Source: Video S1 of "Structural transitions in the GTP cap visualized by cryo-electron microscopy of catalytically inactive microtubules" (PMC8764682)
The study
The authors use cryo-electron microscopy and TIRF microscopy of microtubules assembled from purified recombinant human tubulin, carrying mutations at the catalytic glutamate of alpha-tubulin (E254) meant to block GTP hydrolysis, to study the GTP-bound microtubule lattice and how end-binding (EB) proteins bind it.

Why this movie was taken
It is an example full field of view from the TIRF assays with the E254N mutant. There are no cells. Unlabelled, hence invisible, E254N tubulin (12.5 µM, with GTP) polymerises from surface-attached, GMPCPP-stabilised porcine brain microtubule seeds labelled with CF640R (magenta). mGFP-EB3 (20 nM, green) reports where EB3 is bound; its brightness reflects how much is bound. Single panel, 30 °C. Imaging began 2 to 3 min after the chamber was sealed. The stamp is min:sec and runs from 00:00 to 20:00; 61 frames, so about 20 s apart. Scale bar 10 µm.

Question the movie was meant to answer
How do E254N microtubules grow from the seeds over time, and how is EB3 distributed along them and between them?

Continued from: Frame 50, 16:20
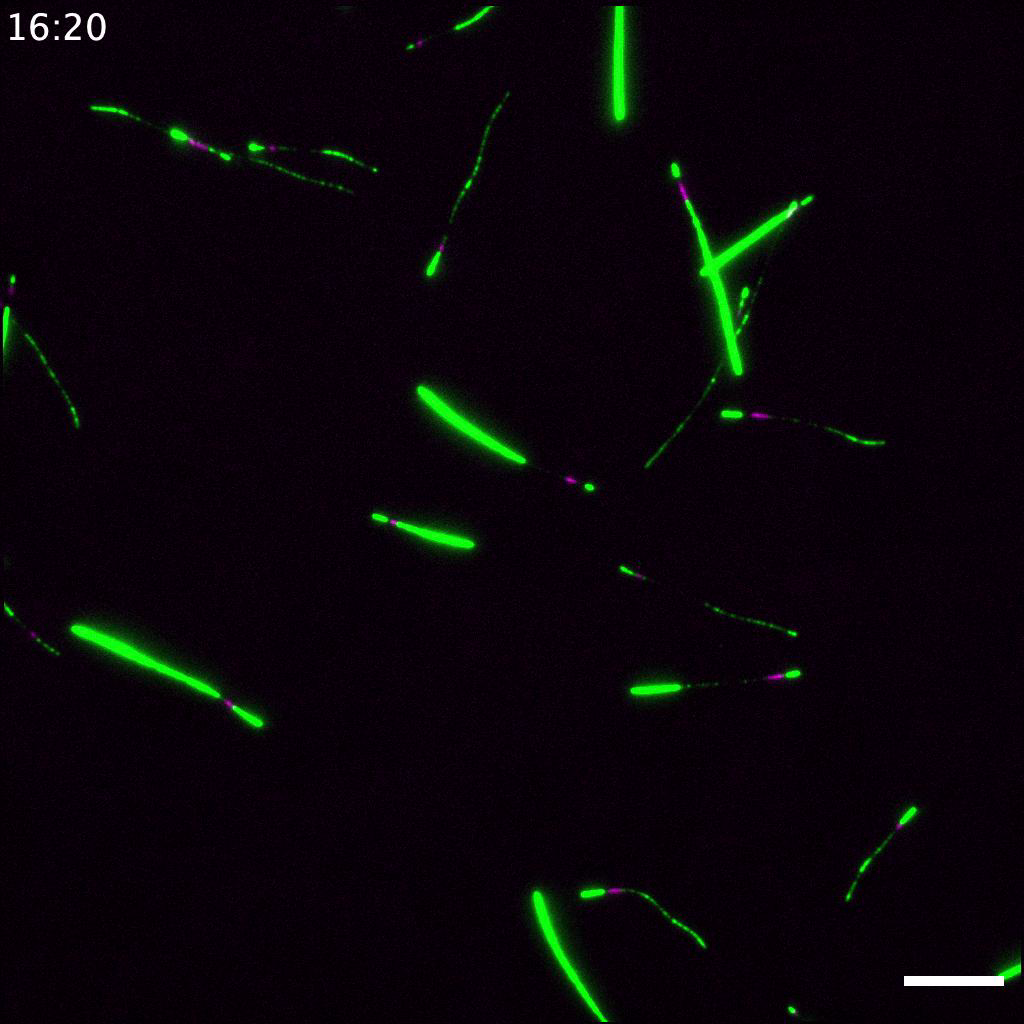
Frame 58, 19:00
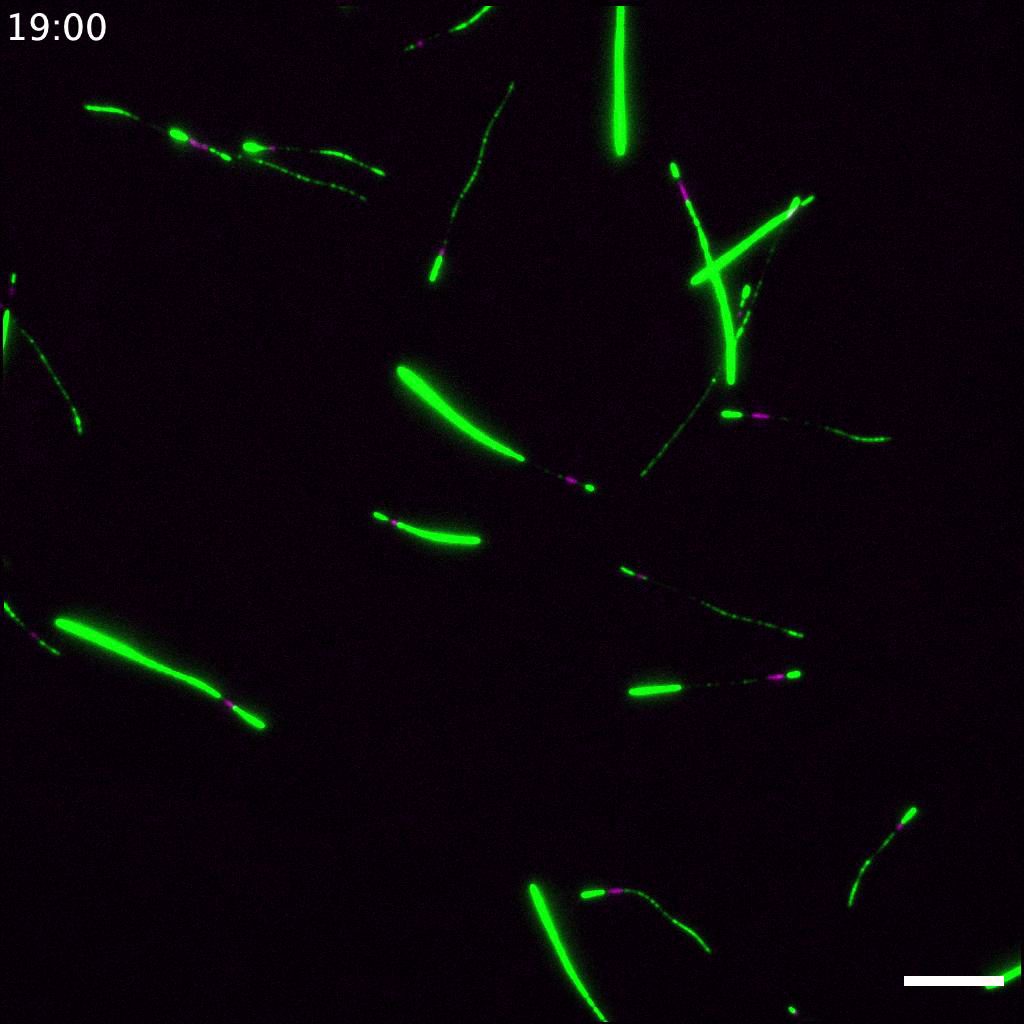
E254N lattice keeps growing without visible shortening, but growth rates now spread widely. Sparse ends mostly gain 0.4 to 1.7 µm in 160 s. Among dense ends, the right-hand patch adds only about 0.2 µm and others 0.5 to 1.7 µm, while the central patch adds nearly 3 µm. The dense end at the top adds about 3.5 µm, although its far end is out of view, so sliding is possible. Both fast tips slowed to about 0.5 µm per minute earlier and have since more than doubled that. Falling free tubulin cannot explain an acceleration; individual tip structure probably matters.

At upper left, the tip that had turned sparse now makes dense lattice again, leaving dense, sparse and dense stretches in series along one polymer. The dense tip on the long sparse microtubule below the centre lengthens too.

Two dense microtubules bend: the crossed one by about 17:20, the short one near the centre around 18:00. Their younger lattice stays EB3-saturated, so curvature does not disrupt this state. Tip pushing or loosened surface contact could bend them.

Old dense lattice continues to lose EB3 relative to lattice near the tips, and the patches taper further at their inner ends without spreading inward.

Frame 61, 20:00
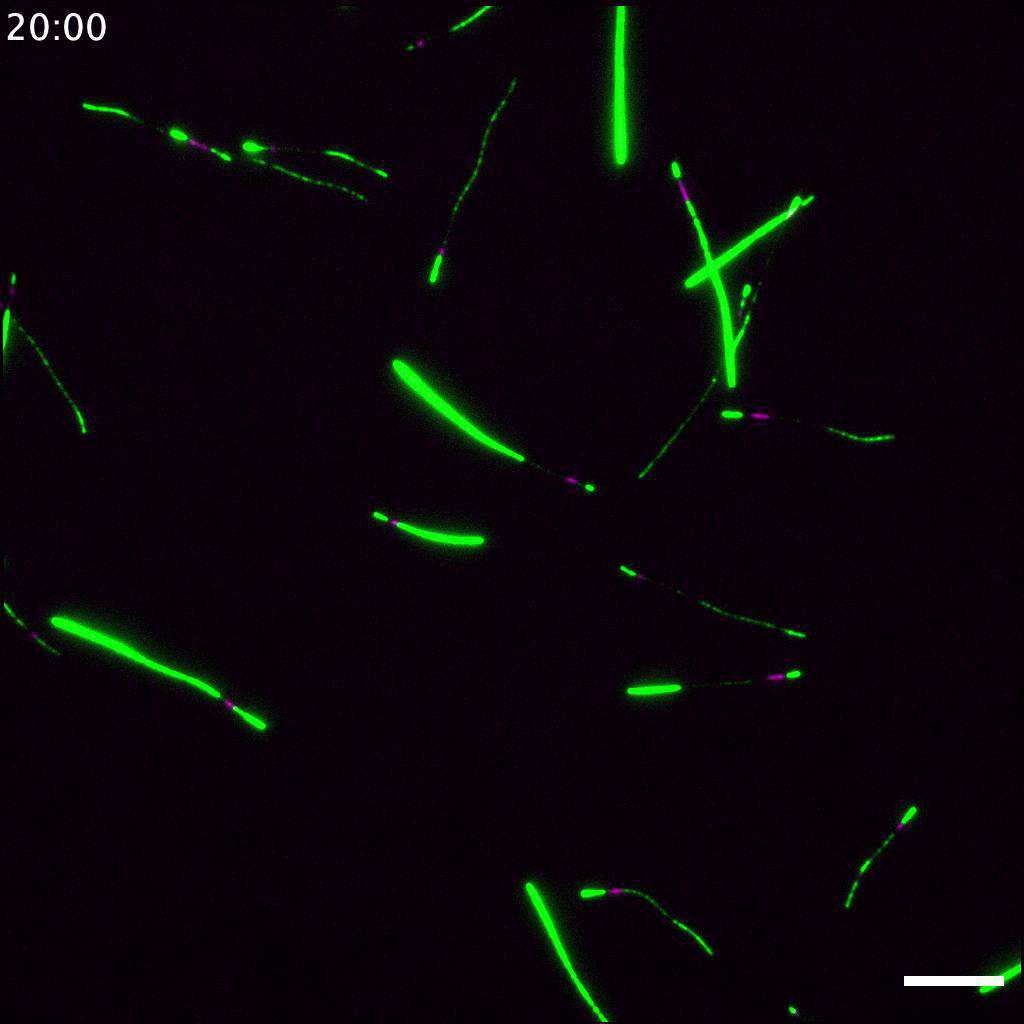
E254N tubulin is still adding to the lattice after 20 minutes, with no clear shortening, as expected if blocked hydrolysis removes the trigger for catastrophe. In this last minute the central patch, the dense end at the top and the late-starting dense lattice each advance about 0.6 to 0.9 µm. The short dense microtubule and several sparse ends gain about 0.2 to 0.5 µm, and the right-hand patch barely moves. Dense lattice therefore includes both the fastest and the slowest ends, so EB3 state alone does not set the rate.

Neither patch has spread toward its seed; instead their inner ends have thinned, so the right-hand patch's saturated edge now lies almost 1 µm further out than when it formed. On the crossed dense microtubule, the beaded stretch nearest the seed shows a small break in saturated EB3. The bent microtubule's thickened segment stays intermediate.

Growth thus appears to preserve graded EB3-binding states along one polymer. Templating at the tip, with occasional switches in either direction, fits best, and old lattice slowly loses EB3. EB3 brightness cannot reveal whether protofilament number, conformation or nucleotide underlies it.

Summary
GMPCPP seeds template polymer from unlabelled E254N tubulin, and EB3 exposes lattice states from sparsely speckled through intermediate to saturated. Both extremes are present at 00:00. Over 20 minutes, extensions grow without clear shortening, as expected if hydrolysis no longer destabilises them. Many opposite ends, probably minus ends, stay short. The lower-left dense extension lengthens from about 3 to 19 µm, slowing from roughly 1.3 µm/min before 03:00 to 0.6 µm/min after 16:20. Sparse extensions reach a similar length, so EB3 state does not set speed.

Most sparse extensions begin to add EB3-richer lattice at their tips by about 03:00. The central and right-hand tips become saturated; others reach intermediate or, later, dense binding. Borders then do not move toward the seed, suggesting that new tubulin copies the tip's structure. Tips also switch back (lower right 09:00–10:00, upper left 11:00–13:40) and start dense late (below the centre, 14:00). A dense lattice begins at an upper-right seed by 04:00–04:20 and later crosses another microtubule (15:20–16:20). Bending does not erase dense binding, but old dense lattice gradually thins.

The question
Partly answered. E254N microtubules grow persistently from both ends of many seeds, usually further on one side, at rates that vary between and within ends, including pauses and late acceleration. EB3 is not confined to growing tips. It saturates some extensions for many micrometres, only speckles others, and can differ on two sides of one seed or along one extension (03:00 and 11:00 show this best). It largely avoids the seeds.

The movie cannot say what distinguishes the lattices, because tubulin is unlabelled and nucleotide, protofilament number and bundling are unseen. The study's chromatography found similar GTP content in E254N and E254A microtubules, and E254A microtubules bind EB uniformly (PMC11893814), so differing conformation is likelier than differing nucleotide. Sparse ends are hard to locate. One field, without a wild-type control, cannot establish how common each state is; in related work wild-type microtubules carry EB3 only at growing ends (PMC11893814).

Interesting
1. EB3 states change at tips, in both directions, and borders do not spread inward at 20 nM EB3. The study's companion movie shows the bright state spreading seedward at 40 nM and retreating at 5 nM, so EB3 binding itself may help hold the lattice conformation. I am confident in the pattern, less so in the cause; the early cluster of switches also suggests a shared trigger. Stepping EB3 concentration during growth, with correlative cryo-electron microscopy across borders, would test it.

2. About six seeds carry a short dense extension opposite a long side that begins sparse (lower right and bottom are clear, 03:00 to 20:00). The slow, probably minus, end may favour the dense state. Confidence is low: few seeds, unknown polarity, and counterexamples with long dense sides. Polarity-marked seeds and counts over many fields would test this.

3. Dense lattice thins with age: on several long extensions it narrows near the seed while lattice near the tip changes much less, and on the crossed microtubule it becomes beaded (16:20, 20:00). That could mean slow ageing, perhaps residual hydrolysis or conformational change. Confidence is high for the gradient, low for ageing. Depletion of EB3 alone should not make a gradient; bleaching could if bound EB3 exchanges slowly. Sparser imaging, fresh EB3 flowed in late, and a phosphate-release assay would separate these.

